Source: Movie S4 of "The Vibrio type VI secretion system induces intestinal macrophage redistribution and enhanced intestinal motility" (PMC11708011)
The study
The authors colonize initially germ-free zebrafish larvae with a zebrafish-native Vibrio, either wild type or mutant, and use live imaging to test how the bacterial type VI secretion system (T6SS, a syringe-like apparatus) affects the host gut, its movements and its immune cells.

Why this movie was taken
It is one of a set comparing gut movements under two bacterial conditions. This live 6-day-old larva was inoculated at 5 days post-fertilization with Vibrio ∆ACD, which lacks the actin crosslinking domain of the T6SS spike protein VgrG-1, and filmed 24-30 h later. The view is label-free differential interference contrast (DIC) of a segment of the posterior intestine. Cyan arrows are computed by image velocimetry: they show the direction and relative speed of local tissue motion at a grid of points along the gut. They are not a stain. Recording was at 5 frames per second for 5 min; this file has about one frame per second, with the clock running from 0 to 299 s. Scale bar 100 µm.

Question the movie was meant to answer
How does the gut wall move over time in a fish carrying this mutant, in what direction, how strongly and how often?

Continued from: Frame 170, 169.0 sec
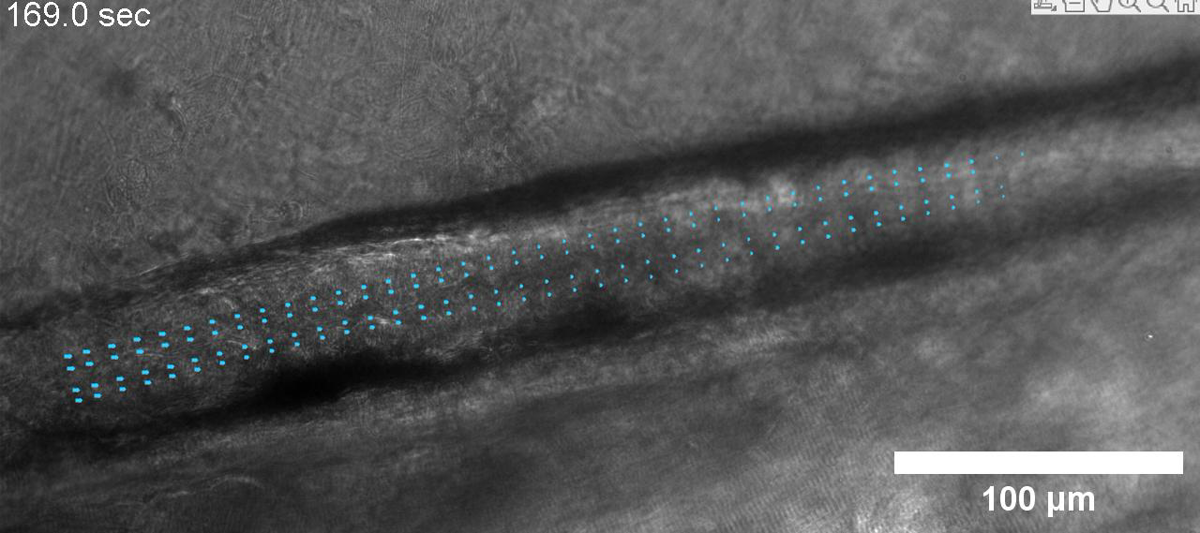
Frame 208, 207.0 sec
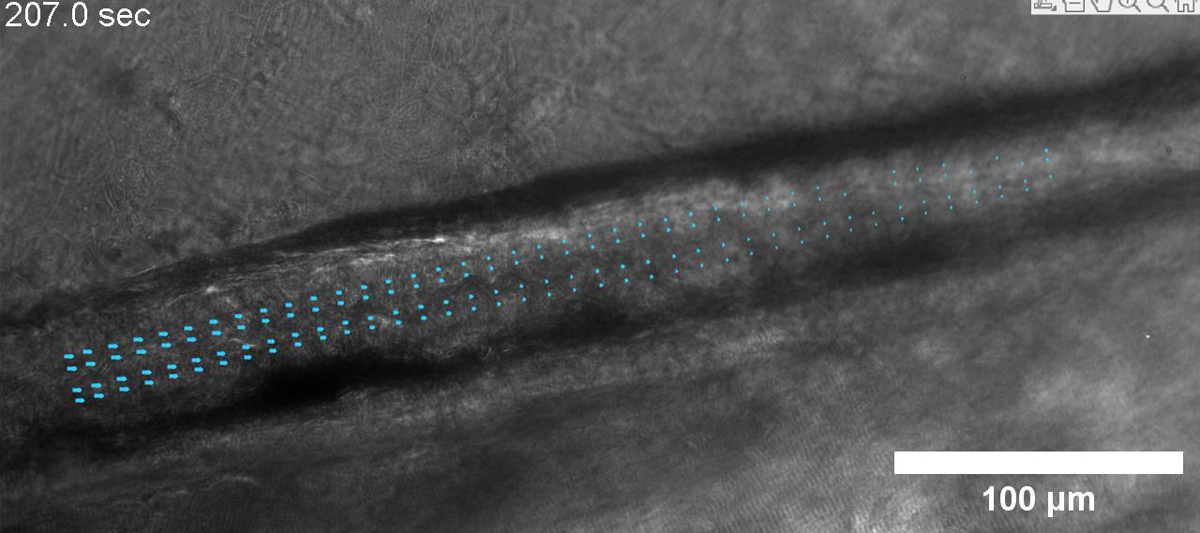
The gut has completed a sixth contraction, which came early and weakly, and is starting a seventh. At 175 s the near-end wall runs inward and slows steadily with distance: this is the sixth push, only 26–27 s after the fifth. Its peak speed in the near half is lower than in the fourth and fifth pushes, and the wave is slow, reaching mid-segment at about 180 s and the far end at 185–186 s. At 182 s wall 50–80 µm inside the near end swings forward again within the same episode, a smaller secondary movement. The near and middle wall then streams back strongly at 183–187 s.

By 188 s motion has broken into patches separated by slower wall, suggesting uneven recoil, and it fades to near stillness by 201 s. Bright wall streaks look shortened at 188 s and lie long again by 207 s, as in earlier cycles.

At 207 s the near end moves inward once more, fastest at its edge, about 32 s after the sixth push. Both starts are led by the near end itself, so a contraction just outside the view probably pushes this tissue before local muscle is recruited. An early weak beat could mean the muscle had not fully recovered, but one case cannot show that.

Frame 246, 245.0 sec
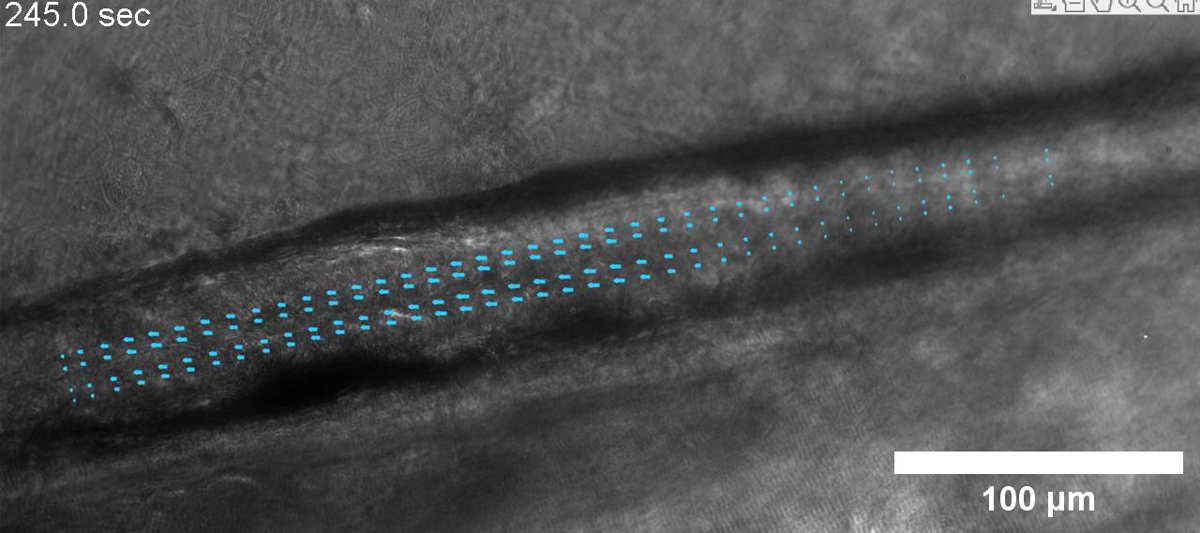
The gut has completed a seventh contraction and is recoiling from an eighth. The seventh, starting at 207 s, pushes the near half briskly at 208 s, and by 211 s the wall parts about 60 µm inside the near end, with the forward peak around 75–150 µm. At 213 s a stretch from about 50 µm inside streams back toward that end, and by 220 s the backward flow has spread over most of the segment. Motion then weakens through 226 and 232 s. The eighth push starts at 237 s and is still driving wall just inside the near end at 239 s; by 245 s the near two-thirds has reversed.

The seventh push follows the sixth by 32–33 s and the eighth comes about 30 s later, so the pacemaker keeps close to its earlier pace after one early beat.

The far end responds only weakly to the seventh wave, moving outward at 215–217 s at about a third of its speed in the first contraction. The thickening takes about 10 s to reach it, against 7 s in the first. Conduction along the tube has therefore probably slowed or weakened while the timing stays similar. Wall streaks shorten during recoil and lengthen at rest, so the movement remains reversible.

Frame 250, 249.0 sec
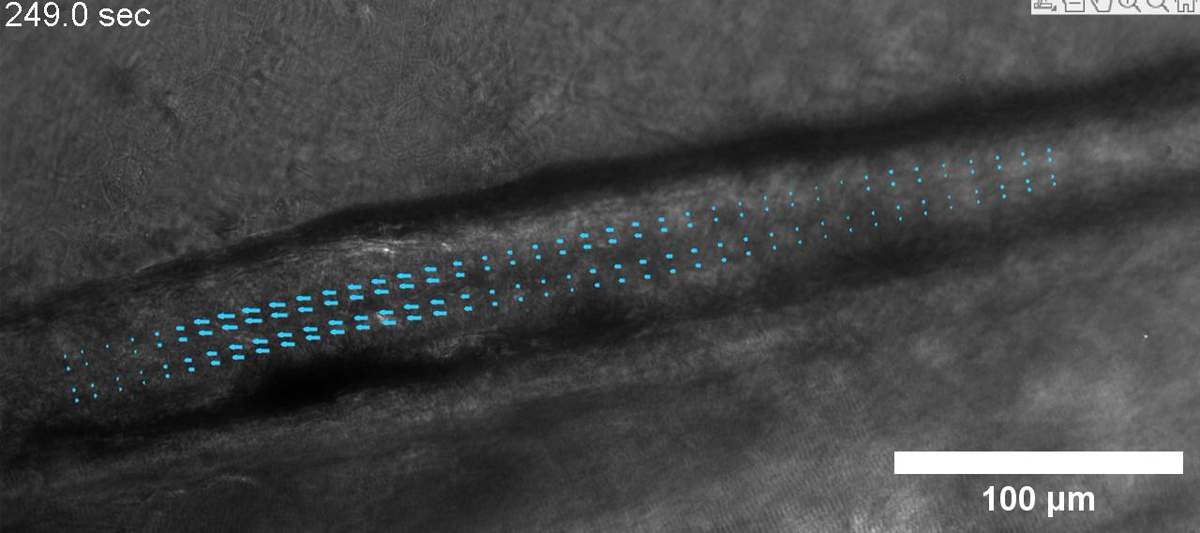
The gut's recoil from the eighth contraction is accelerating and comes in surges, so it is more than a smoothly fading return. At 246 s the fastest backward motion lies roughly 40–110 µm inside the near end. By 247 s it has shifted into the outermost 50 µm or so, with slower wall behind. A broader, more moderate surge fills the near half and beyond at 248 s. By 249 s the outermost 40 µm has nearly stopped while tissue just inside still streams toward it, compressing that stretch lengthwise.

Because the fast zone reaches the near end from inside, this first surge is unlikely to be simply a pull from beyond that end. More probably, stretched or compressed wall releases its load in sequence as muscle relaxes, although fresh shortening of longitudinal muscle could also drive it. Earlier contractions recoiled in pulses too, for example at 29 and 33 s and at 59–60 and 63–65 s, so pulsed return is usual for this gut. The far end moves less and slows by 249 s, so the drive is mainly in the near half.

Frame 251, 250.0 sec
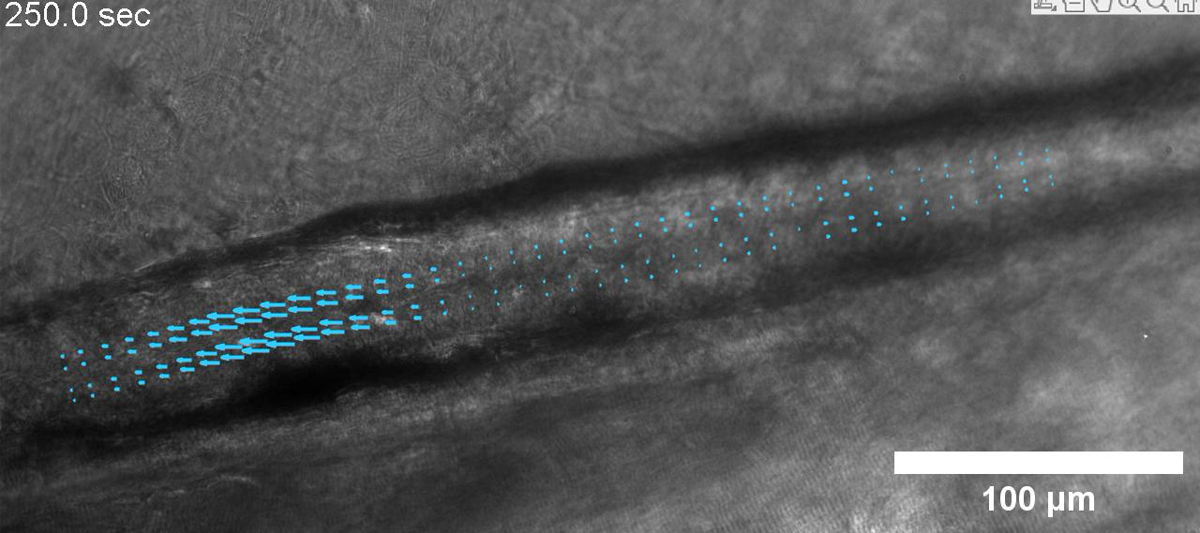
The gut's recoil sends a second surge toward the near end, and this one strengthens as it narrows. At 249 s the fast backward motion was a moderate, fairly even stretch about 50–135 µm inside the near end. By 250 s it peaks at roughly 50–85 µm and is clearly faster, while wall from about 130 µm inward has almost stopped. Wall behind the peak is therefore being stretched, while wall ahead is compressed and the outermost tissue starts to follow. A bright spot in the wall shifts slightly the same way, supporting real displacement.

Purely passive recoil would be expected to fade, so this regained speed makes local muscle shortening more likely, perhaps longitudinal fibres pulling or circular fibres squeezing behind the peak. Sequential release of stored strain remains possible, since neither fibre type is visible and the outline does not clearly narrow. Weak far-half motion still places the drive mainly in the near half.

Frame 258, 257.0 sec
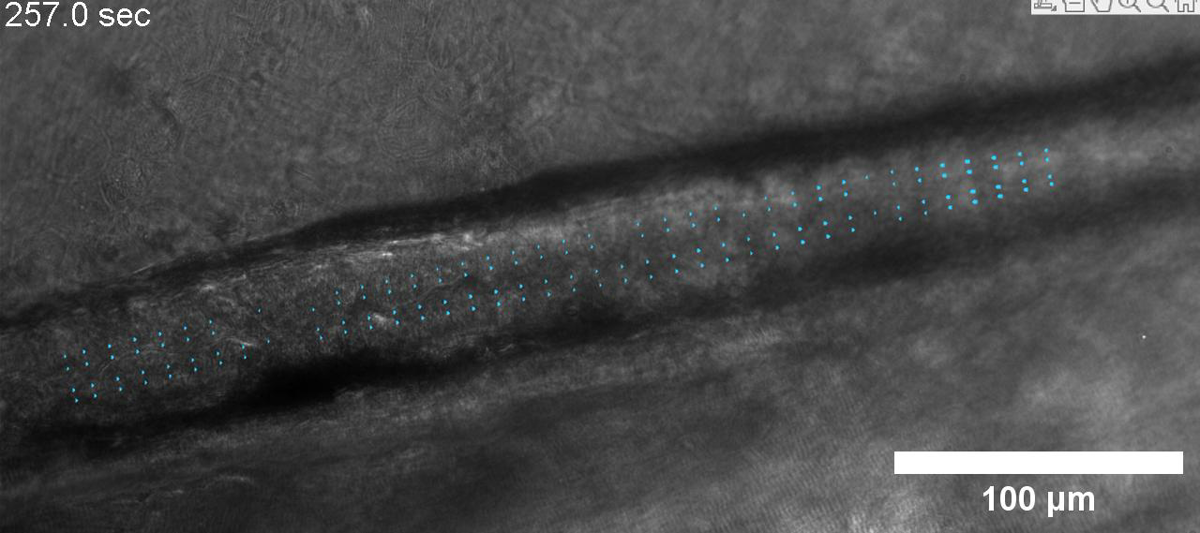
The gut has finished its eighth contraction episode and returned to rest, but only after its near half swung back. The surge toward the near end weakens by 251 s. By 252 s the first 110 µm or so, including the outermost wall, moves briskly inward, slowing to a nearly still zone about 130–140 µm inside, so that stretch is being compressed lengthwise. This return is still visible but weaker at 254 s, and from 255 s the near half only creeps.

The abrupt reversal suggests that the shortening behind the surge was brief and that strained wall rebounded as muscle relaxed. Because the near end itself moves, push from tissue just outside the view could also contribute. The far half moves back moderately at 251–252 s too, so this late phase is not confined to the near half. The faint far-end motion at 256–257 s is too small to count as a new wave.

Wall streaks lie long again by 257 s, supporting reversible shortening. The episode lasts roughly 17–18 s from its push at 237 s, similar to the first.

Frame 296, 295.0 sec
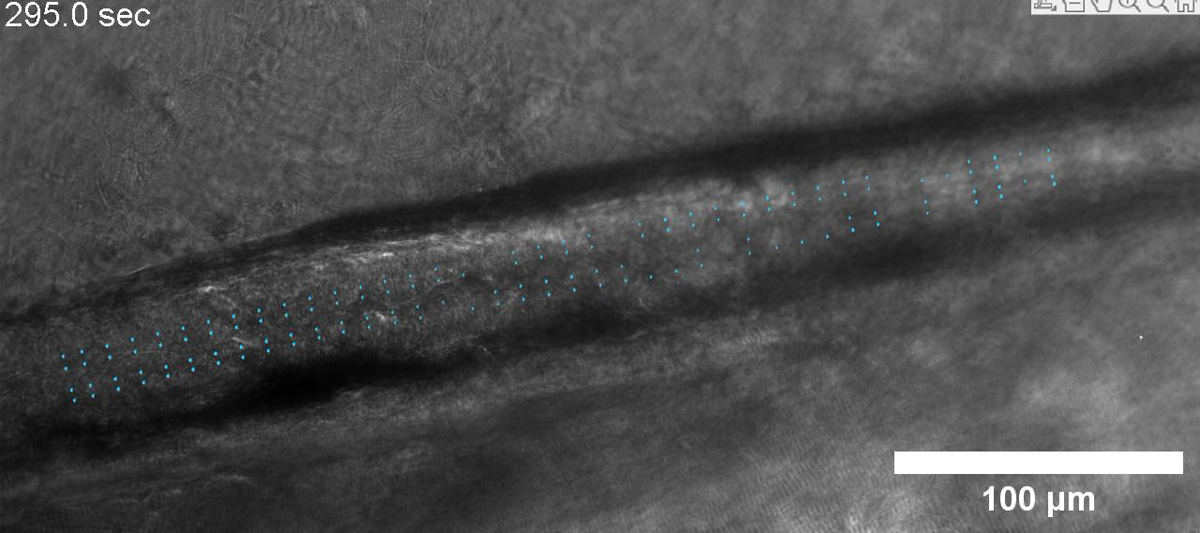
The gut has fired a ninth contraction and returned to rest, with its timing close to the usual rhythm. The near half creeps inward at 263 s and the push starts at 265 s, about 28 s after the eighth. It stays mostly within the near half for several seconds. By 270 s the outermost wall streams strongly outward from a nearly still zone about 70 µm inside the near end, while tissue beyond is carried toward the far end. Nine pushes average about 31 s apart.

This wave is slow. Its thickening reaches the far end about 11 s after the push, against 7 s in the first two contractions, so a front that moved at about 55–60 µm/s now moves at about 30 µm/s, with weak far-end motion. Slower conduction or less muscle recruited along the way could explain this; the resting wall there stays about as sharp, so lost focus is unlikely.

By 276 s the backward flow covers over half the segment. The near end swings gently inward by 282 s, and motion has nearly ceased by 295 s. Wall texture returns to within about 1.5 µm of its place before the push, so the wall oscillates without lasting displacement, probably through muscle relaxation and elastic recovery. Luminal transport remains unseen.

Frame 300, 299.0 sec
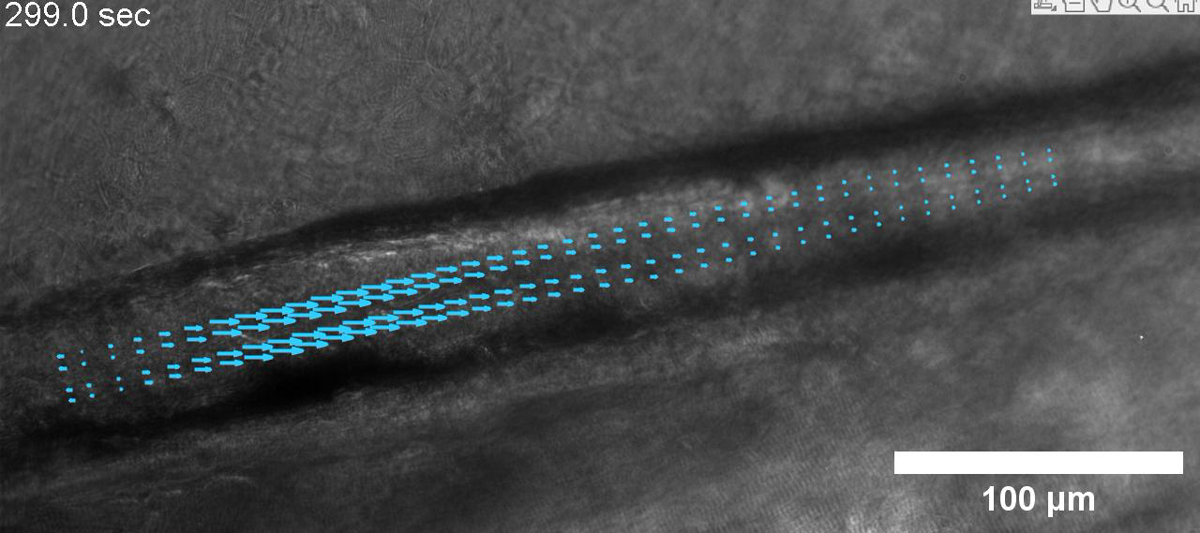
The gut launches a tenth contraction as the recording ends, and consecutive seconds resolve how it starts. The wall is still at 295–296 s. At 297–298 s the near-end tissue moves inward first and fastest, slowing with distance. By 299 s the outermost 20 µm or so has nearly stopped, while tissue about 60–105 µm inside surges toward the far end. Wall behind this peak is being stretched and wall ahead compressed; the far end barely moves.

This order supports a wave entering from outside the view, first pushing the segment and then probably recruiting its own muscle. The pushes at 116, 175, 207 and 265 s were also led by the near end, so this lead-in is a usual start. Circular squeezing and longitudinal shortening remain inseparable in this first second or two.

The push comes about 33 s after the ninth, so the rhythm stays near 31 s, or two per minute, consistent with pacemaker control. In this fish, gut carrying ∆ACD Vibrio still contracts recurrently; whether that is weaker or slower than with wild type needs the paired recordings.

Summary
The larval gut is a muscular tube: in zebrafish, circular and longitudinal smooth muscle surround the epithelium, coordinated by enteric neurons and probably paced by interstitial cells of Cajal. None is labelled here, so their roles are inferred from wall displacement.

This gut opens the recording settling from an earlier contraction, then alternates rest with ten pushes, starting near one end of the measured segment (the near end) at about 20, 53, 85, 116, 149, 175, 207, 237, 265 and 298 s. In each cycle seen in full, wall inside that end drives toward the far end, the forward motion travels along the tube, and the wall then streams back in pulses. Episodes last roughly 15–18 s. In the rests the near third creeps forward 1–3 µm, and texture returns to within about 1.5 µm of its earlier resting place.

The tube thickens by about 1–3 µm as each wave passes, near end first, while wall streaks crumple. Together these suggest reversible lengthwise shortening, though contents pushed into the segment could add to it. No circular constriction is seen. Active shortening probably drives the push, and relaxation with elastic recovery much of the return.

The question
Largely answered for this fish. Frequency: ten pushes in 5 min, averaging 31 s apart (26–33 s), about two per minute. Direction: motion is mainly lengthwise and two-way, a push from near to far end and then return, carried by a wave that travels near to far. Frames at 20–26, 53–59 and 299 s show the push, 93 and 245–250 s the return, and 38–40 and 295–296 s the rest. Strength: wall is typically carried a few µm, at about 1 µm/s and locally up to about 3.5 µm/s, most in the near and middle parts.

No landmark fixes head or tail. The tube tapers toward the far end, which is probably nearer the vent, and in other larvae waves in the proximal two-thirds of the posterior intestine ran only anterograde, with mixed directions near the rectum (PMC11611181). So these waves are probably anterograde. In the paired wild-type recording, one fish, waves also run from the same side of the view to the other, roughly every 34 s, but wall motion is about three times larger (root mean square about 1.6 against 0.5 µm/s); some of that may be whole-body jolts. The pair suggests a difference in strength more than in frequency, but two fish cannot show what ∆ACD changes.

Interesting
1. The wave slows and its reach fades while the rhythm holds. Thickening takes about 7 s to reach 300 µm in the first two contractions and 10–11 s in the sixth to ninth, and far-end outward speed falls from about 1.2 to 0.4 µm/s or less. Weaker coupling between muscle cells, fatigue, anaesthetic or cooling could do this. Confidence is moderate for the change, low for the cause; longer recordings with temperature control would test it.

2. Recoil comes in pulses and can regain speed. Backward flow peaks more than once in several contractions, and at 249–250 s it strengthens as it narrows, then reverses by 252 s. This could mean repeated muscle activation rather than passive rebound. Confidence is moderate for the motion, low for the cause; calcium imaging in smooth muscle alongside full-rate velocimetry would separate them.

3. Near-end wall often moves inward before the local push (116, 175, 207, 265 and 297–298 s). Contraction outside the view may push this segment and even trigger its muscle by stretch. Confidence is moderate that the drive enters from outside the view, low for stretch triggering. A wider view, with enteric neurons silenced or the wall locally stretched, would test it.

